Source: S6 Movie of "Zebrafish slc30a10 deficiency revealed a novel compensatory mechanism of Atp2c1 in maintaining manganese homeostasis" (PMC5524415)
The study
The authors made zebrafish slc30a10 mutant lines with CRISPR/Cas9. The human gene SLC30A10 encodes a manganese (Mn) efflux transporter, and mutations in it are linked to an inherited Mn metabolism disorder. They compare mutant and wild-type fish with and without Mn added to the medium.

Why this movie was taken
It is one of a set recording the behaviour of 6 dpf (days post-fertilization) embryos of different genotypes and Mn doses. Here slc30a10 mutants (per the text, the line with a 10-bp deletion) were exposed to 150 μM Mn, a relatively low dose, for 24 h starting at 5 dpf, and filmed at 6 dpf. The first and last frames show a single view with one fish. It is transmitted-light imaging with no fluorescent marker, so colours are the animal's own; the methods name a Nikon SMZ18 stereo microscope. In the escape-response test the tail is touched with a soft tip; whether that is done in this movie is not stated. Frame interval, duration and scale are not given.

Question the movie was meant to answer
How does a mutant embryo behave after this Mn exposure, in its body position and any movements?

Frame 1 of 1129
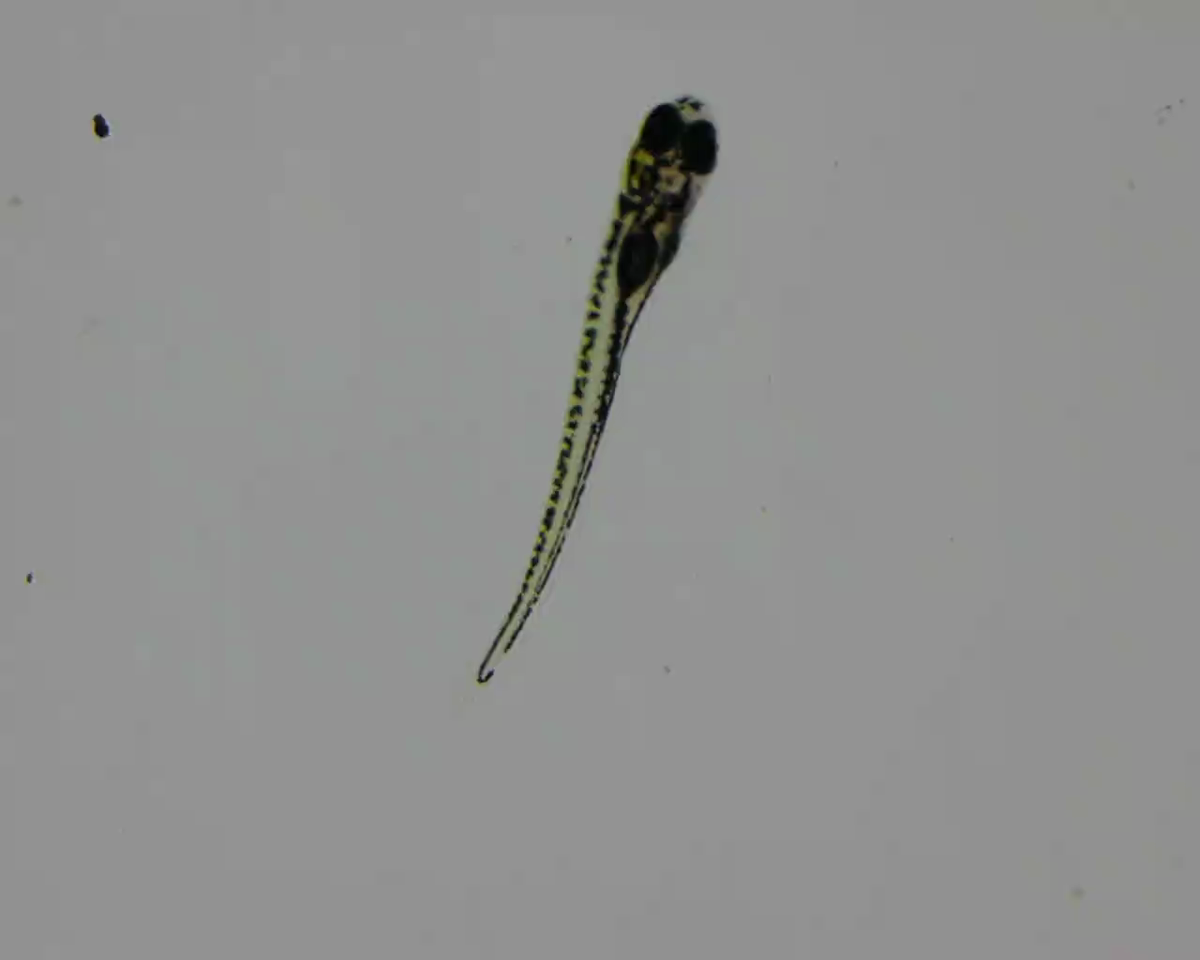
A 6 dpf zebrafish normally keeps itself back-up: the utricle in the inner ear senses tilt, hindbrain vestibular neurons relay it to the eyes and spinal cord, and fin and trunk muscles correct the roll, while an inflated swim bladder provides lift. Spinal circuits drive swimming in short bouts of alternating left-right muscle contraction, and Mauthner and related hindbrain neurons trigger fast escapes. In other work, SLC30A10 pumps Mn out of cells, and its loss lets the metal build up in the body, including the brain. This mutant has had a day of added Mn, so the test is whether its neural and muscular control still holds.

The larva already seems to be rolled partly onto its side. The dorsal and ventral pigment stripes run along opposite edges of the trunk, as in a flank view, yet both eyes remain visible, so the tilt is oblique rather than a full 90 degrees. The dark oval behind the head is probably the gas-filled swim bladder, which would argue against failed inflation as the simple cause. The trunk is gently bowed and the tail intact. One frame cannot separate a lasting postural defect from a passing roll, nor show whether the fish can move or right itself.

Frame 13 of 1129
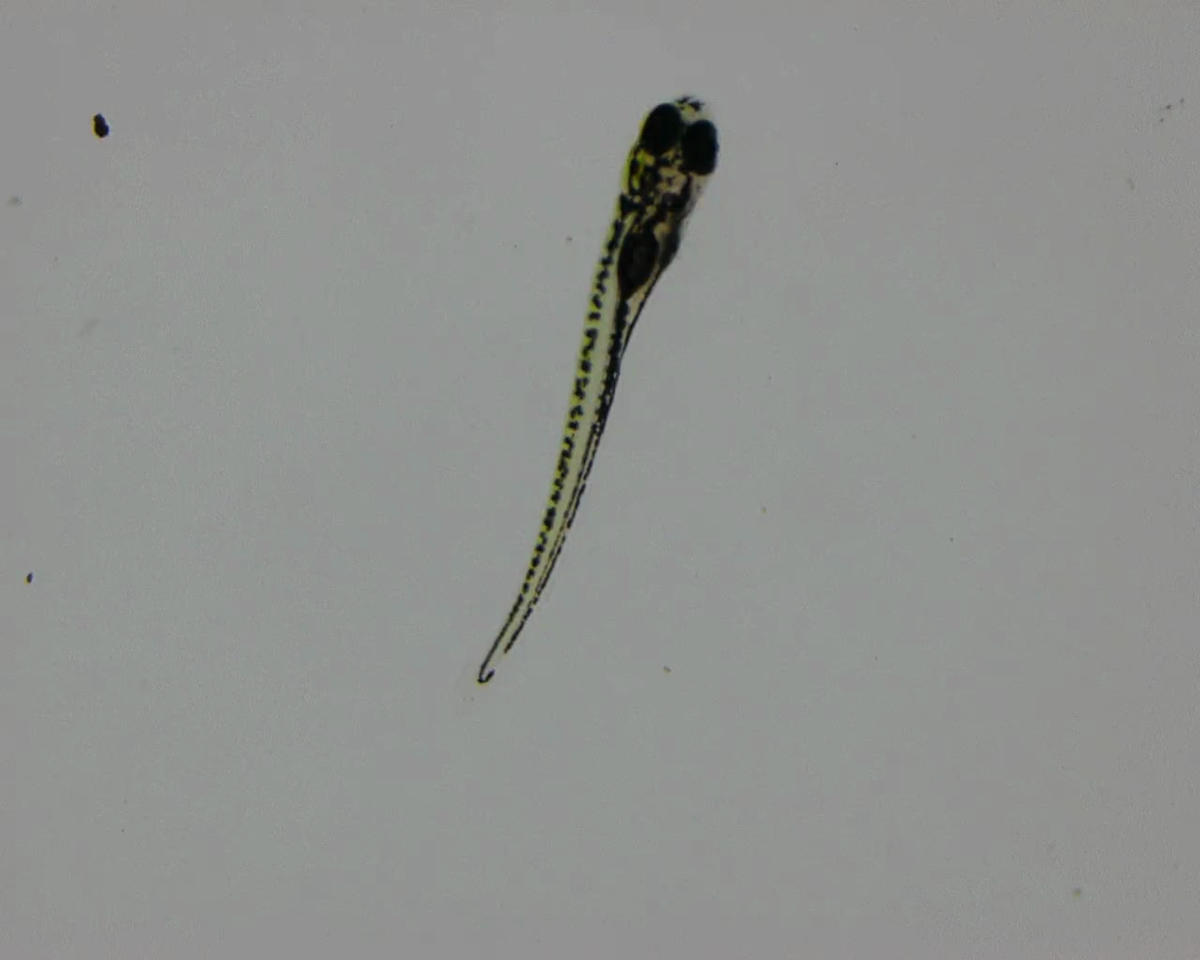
The larva keeps its position and oblique roll over this very short start: its head, trunk and tail tip hold the same places and the body keeps its gentle bow. No swimming bout or righting movement answers the tilt here. The camera repeats each captured picture for about 12 frames, however, so this stretch holds little more than one new view. It can exclude a fast, ongoing turn, but not yet a slow one.

Stillness alone says little about motor health, because larvae of this age normally rest between bouts. What is less expected is resting while tilted, since a larva with working balance reflexes usually rests back-up. That would fit weakened vestibular sensing or postural drive, possibly from Mn build-up, but weak muscle or uneven buoyancy could look the same. Whether the fish can swim, and whether it rights itself when it does, remains open.

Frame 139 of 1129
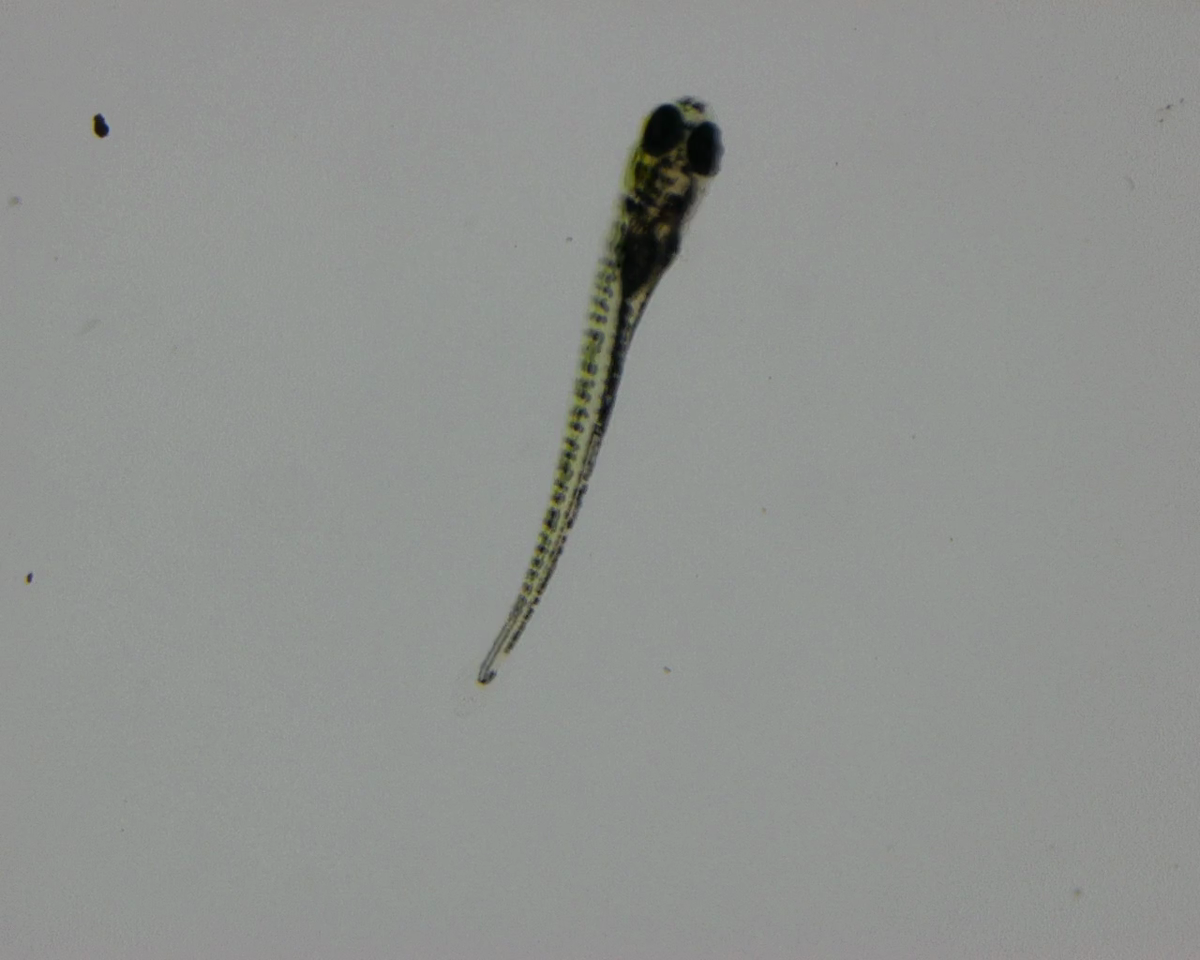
The larva now rolls about its long axis toward back-up, its first clear movement. Apart from a very slight drift of roll angle it rested through about frame 125. By frame 139 the dorsal melanophores had shifted in from the trunk's edge by about a tenth of the trunk's width, the eyes had moved apart and the swim bladder's outline was obscured. The melanophores look doubled, probably because old and new positions overlap in the recording, so this is not a full turn onto the upper face.

Head and tail tip barely shift and the body keeps its bow, so this is a nearly pure roll, not a swimming bout or escape. It could be vestibular righting: in other work, roll-tilted larvae right themselves without swimming by a slight body bend near the swim bladder, with pectoral fins helping a little [PMC10006170]. Neither is resolved here. No touching tool is visible and nearby particles stay put, but a small water disturbance could also roll the fish passively. If active, the roll weakens my suggestion of lost balance control, leaving delayed or weak correction possible; whether upright posture is reached or held is open.

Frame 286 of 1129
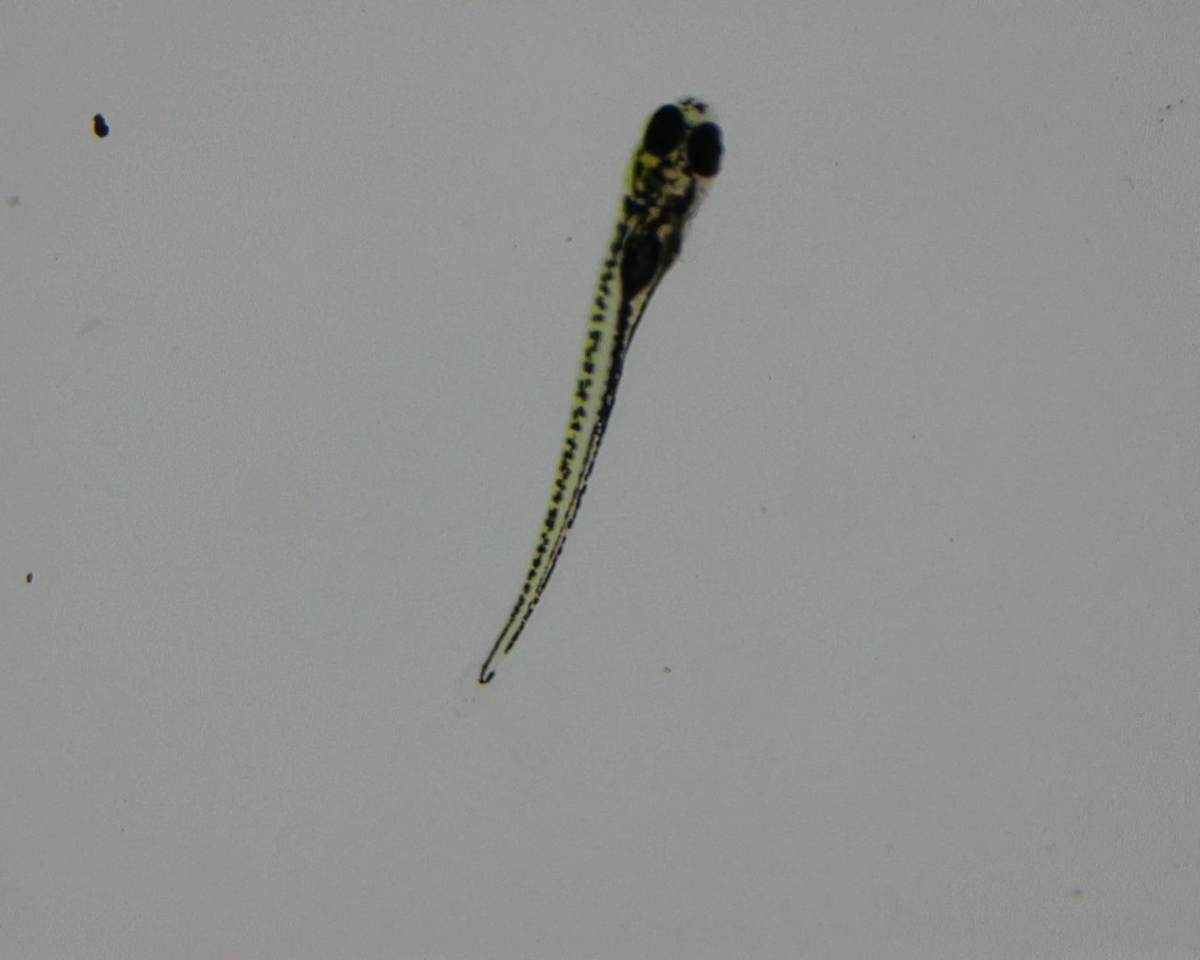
The larva rolls toward back-up, sinks slowly back, and then repeats the cycle without righting itself. The roll begun near 139 was a real change of angle and outlasted the blur: at about 159 the melanophore row was sharpening but the eyes were still wide apart. The fish then turned gradually, reaching nearly its starting tilt by about 193–205. It rested there to about 229, rolled again from 241 to a peak near 263, and by 286 was sinking back but not quite settled.

The repeat, with nearby particles still, makes active muscle force more likely than one water disturbance, so some motor drive probably survives. Each roll builds over one to three captured pictures and fades over about five. That fits a brief muscle pulse followed by slow settling toward a tilted resting posture, with the corrective drive too weak or short to reach upright. The pulses could be failed vestibular corrections, spontaneous twitches or fin beats, since fins are not resolved. The body bow and place barely change, so there is no swimming bout.

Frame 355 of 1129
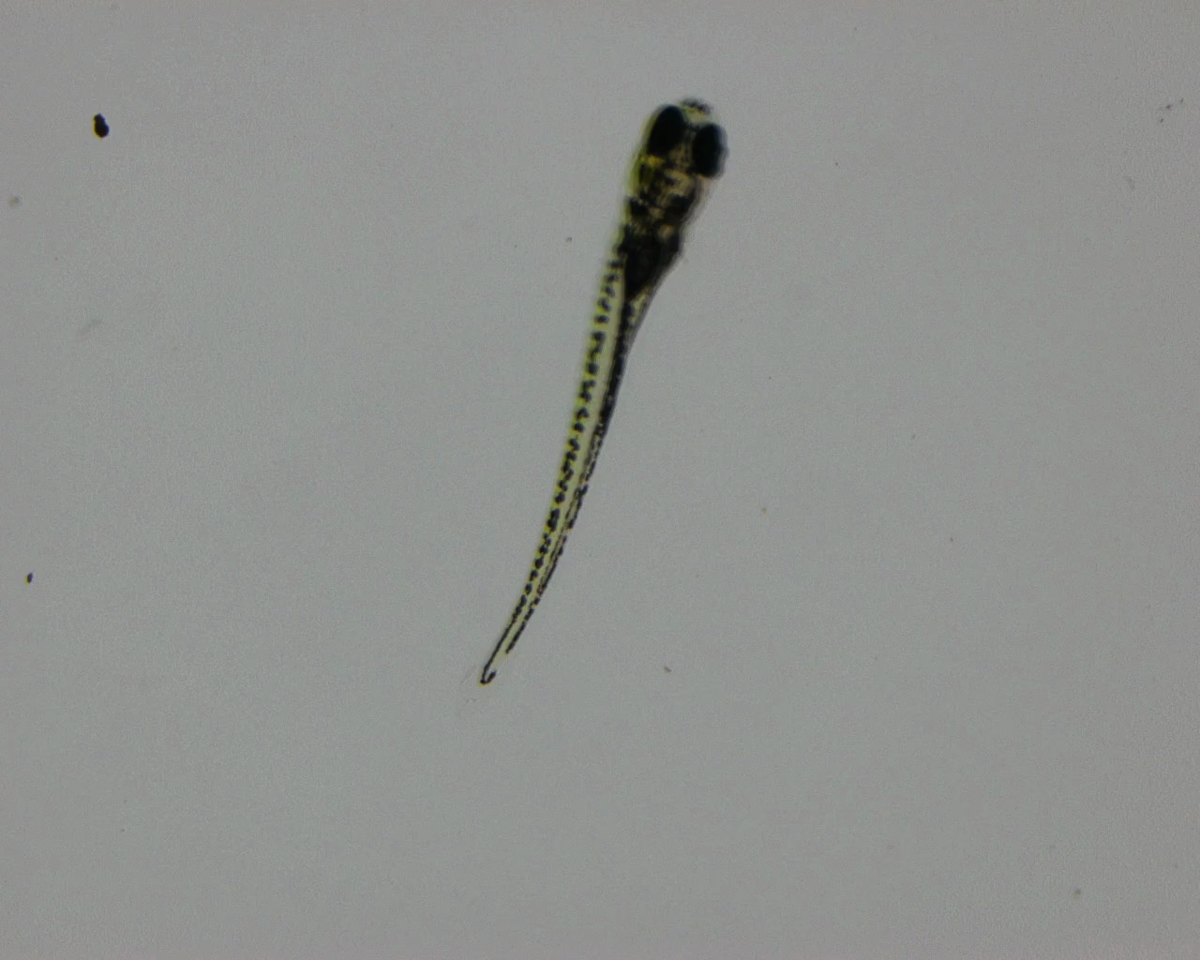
The larva makes a third roll toward back-up, its largest so far, and again stops short of upright. It finished sinking from the previous roll by about 321, when the melanophore row and eye spacing had returned to their starting places. From 331 it then rolled in steps over three captured pictures: by 343 the eyes had already moved apart, and by 355 the dorsal melanophores lay farther in and the flank partly covered the swim bladder.

The first three rolls began near 137, 241 and 331, roughly every 90–100 frames and always in the same direction, beside still particles. That strengthens the case for an active, recurring muscle drive. The row shifts along the trunk and to a lesser extent in the tail, while the head drifts slightly toward the ventral side, so either a trunk bend or fin force could turn the body. The shared, tilt-opposing direction makes weak vestibular correction plausible, although a repeating spontaneous drive would look alike. The body bow and location still show no swimming bout.

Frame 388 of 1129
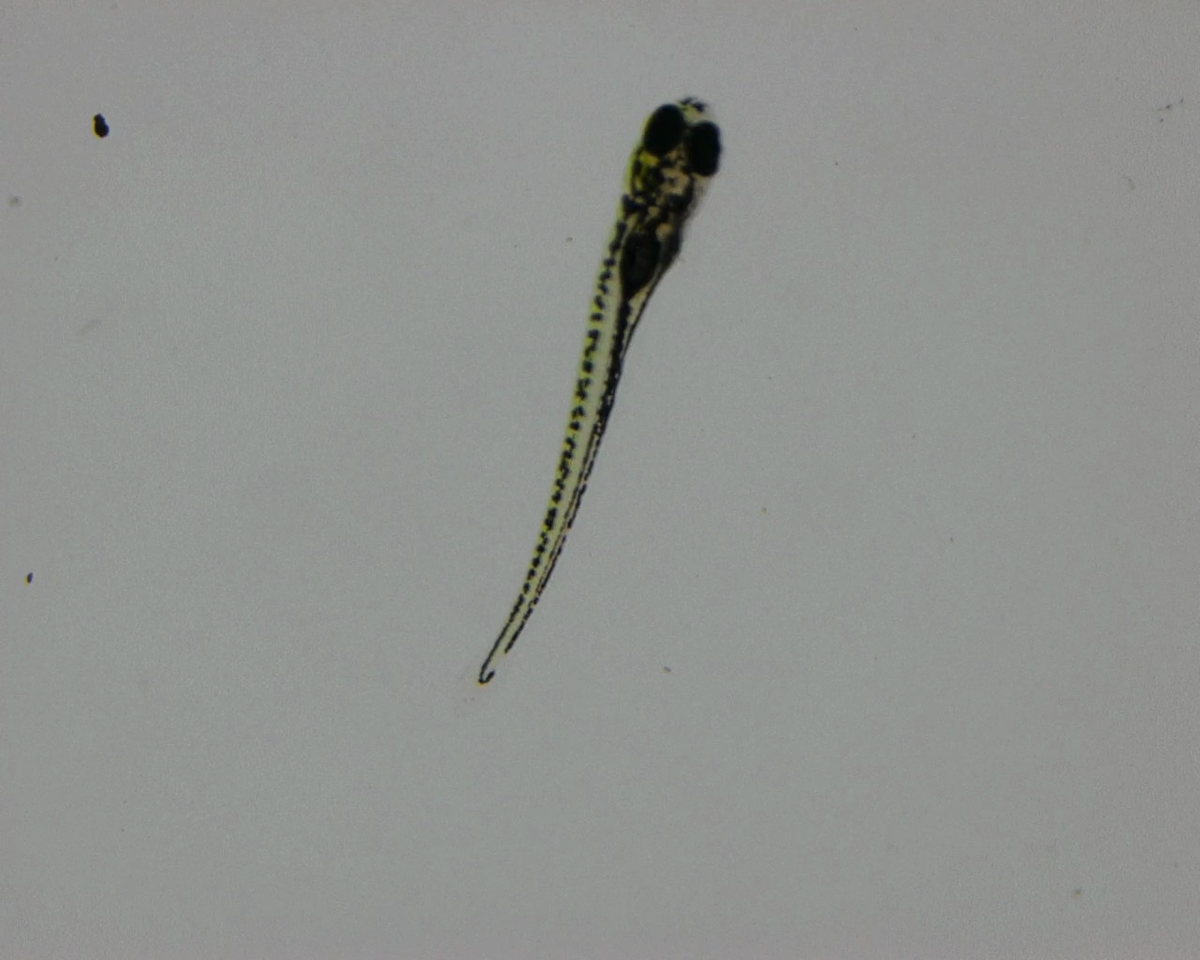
The larva begins sinking back from its latest roll, without having reached a back-up posture. It held its most raised angle through about frame 371, with the flank still partly covering the swim bladder. By 377 the organ's oval was clearer, and by 388 the eyes had moved closer together and the dorsal melanophores lay nearer the trunk's edge. It is only about halfway back to its earlier tilt.

The roll outward took about three captured pictures, while the return is smooth, with no reverse twitch visible, and still unfinished. That supports a muscle pulse followed by mostly passive settling, as gravity and swim-bladder lift turn the body against water drag, or by slowly fading muscle tone. The larva therefore probably lacks sustained postural force more than the ability to contract muscle, though this cannot tell weak vestibular drive from weak muscle. The tail tip and body bow stay nearly unchanged, so there is still no swimming bout.

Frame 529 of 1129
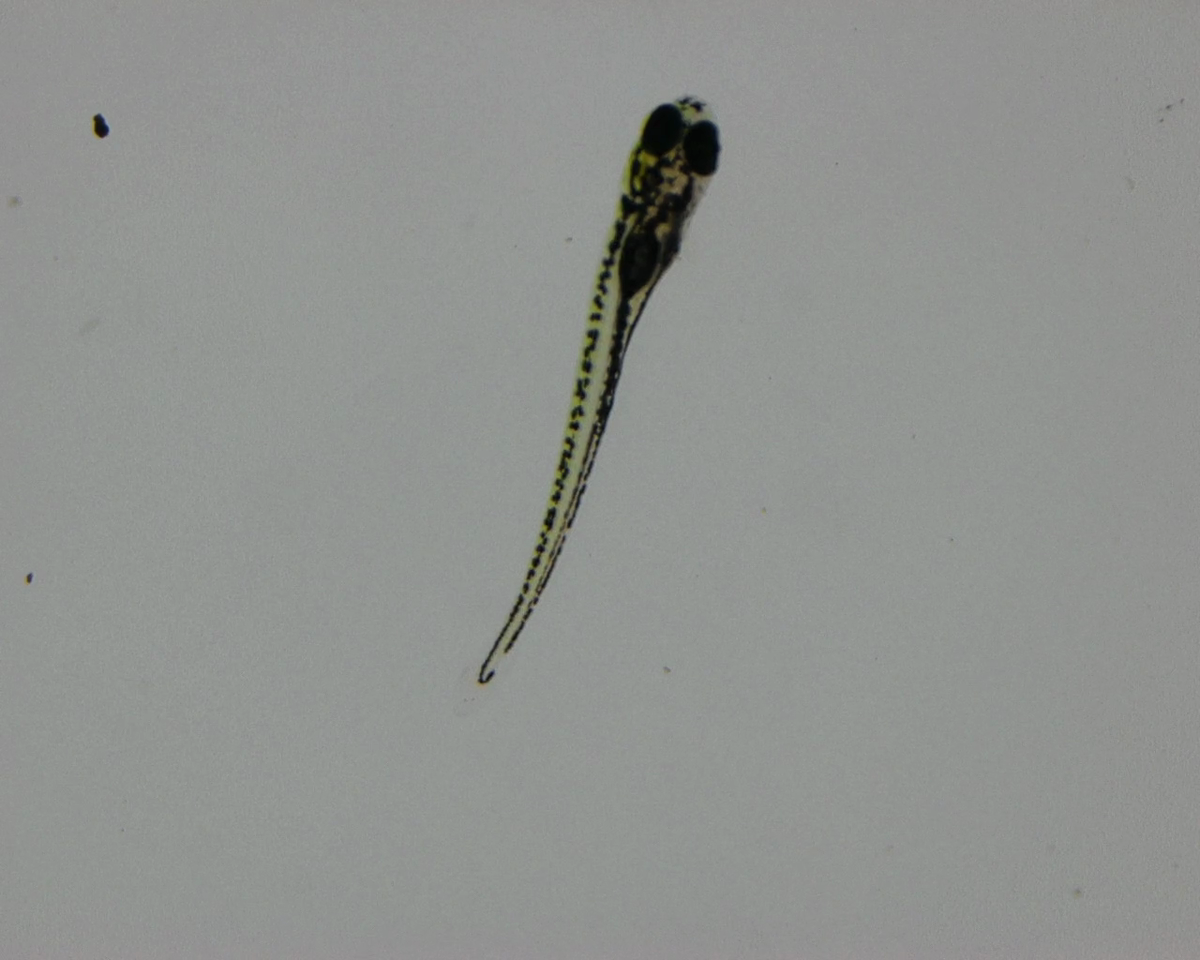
The larva goes on rolling weakly toward back-up rather than resting. It sank most of the way to its oblique tilt by about 413, rolled gently up again by 435, and sank slowly through 481. By 493 a quicker roll smeared the dorsal melanophores and spread the eyes, and through 529 the fish was sinking from that one too. These rolls are smaller than the one at 355, and none reaches upright or becomes swimming.

The recurrence supports the idea of a repeating muscle drive: roll after roll begins some 70–100 frames after the last, always in the direction that opposes the tilt. The fish also no longer sinks quite as far between pulses as it did before 139, so some postural tone may persist. Weak vestibular correction fits this pattern somewhat better than random twitches, but a spontaneous rhythm with a fixed mechanical effect would fit too. Weak muscle could limit either one.

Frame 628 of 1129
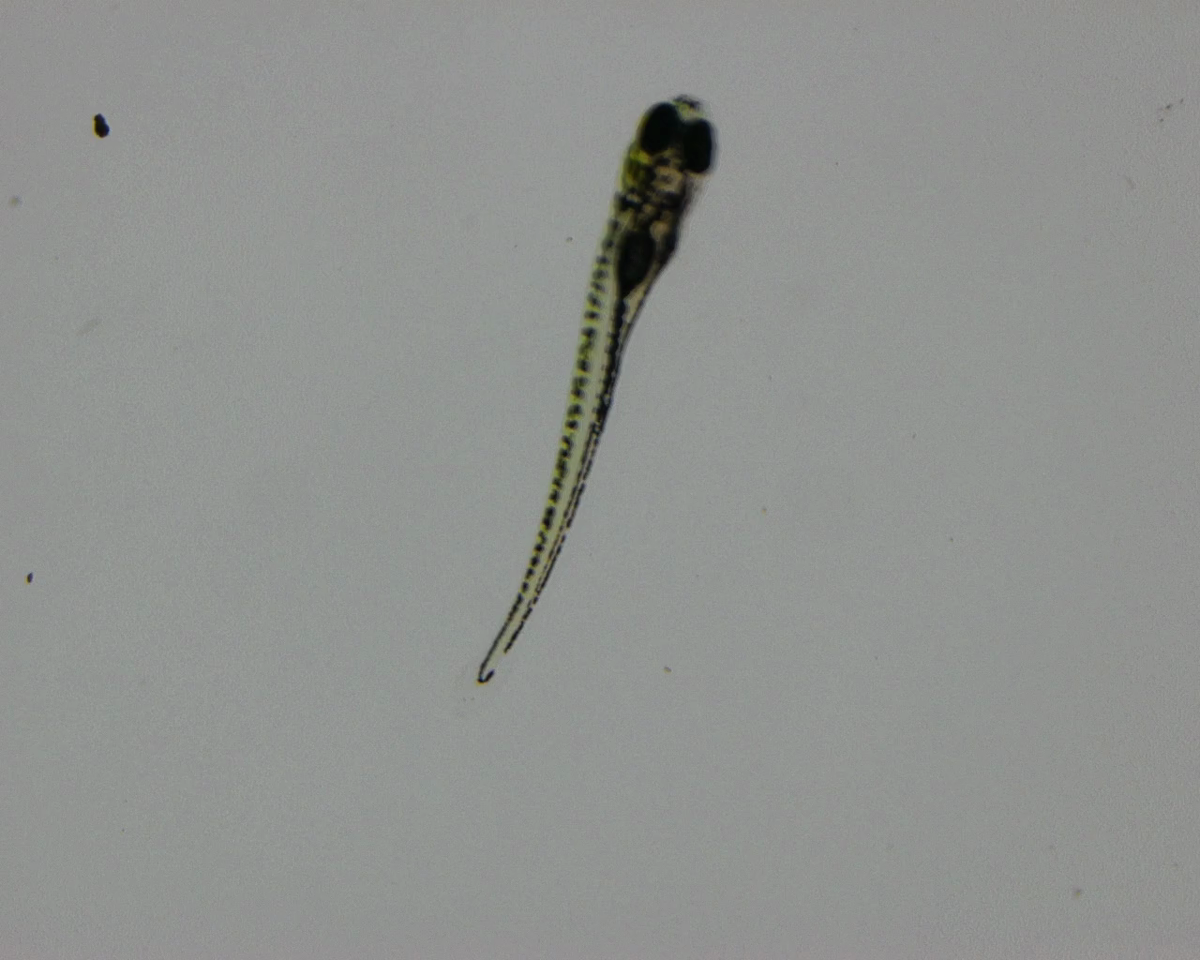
The larva makes one more weak roll toward back-up, then moves abruptly the other way, onto its flank. It had sunk to its starting tilt by about 561–573. By 583 the melanophores blurred, the eyes spread, and the raised angle lasted to about 607 before fading at 617. At 628 the head and front trunk shift toward the dorsal side, the eyes close together and the smeared dorsal row moves out to the trunk's edge. The tail tip moves little and nearby particles stay in place.

This reversal differs from the earlier slow sinking, since it appears within one captured picture. It could be an opposing twitch of trunk or fin, or a sudden release of the muscle force that held the small raised posture. Water flow is unlikely with the particles still. A movement that adds to the tilt is not what a balance correction should do, so spontaneous drive regains some weight. Motor output persists, but whether the vestibular system, hindbrain or muscle limits posture cannot be told.

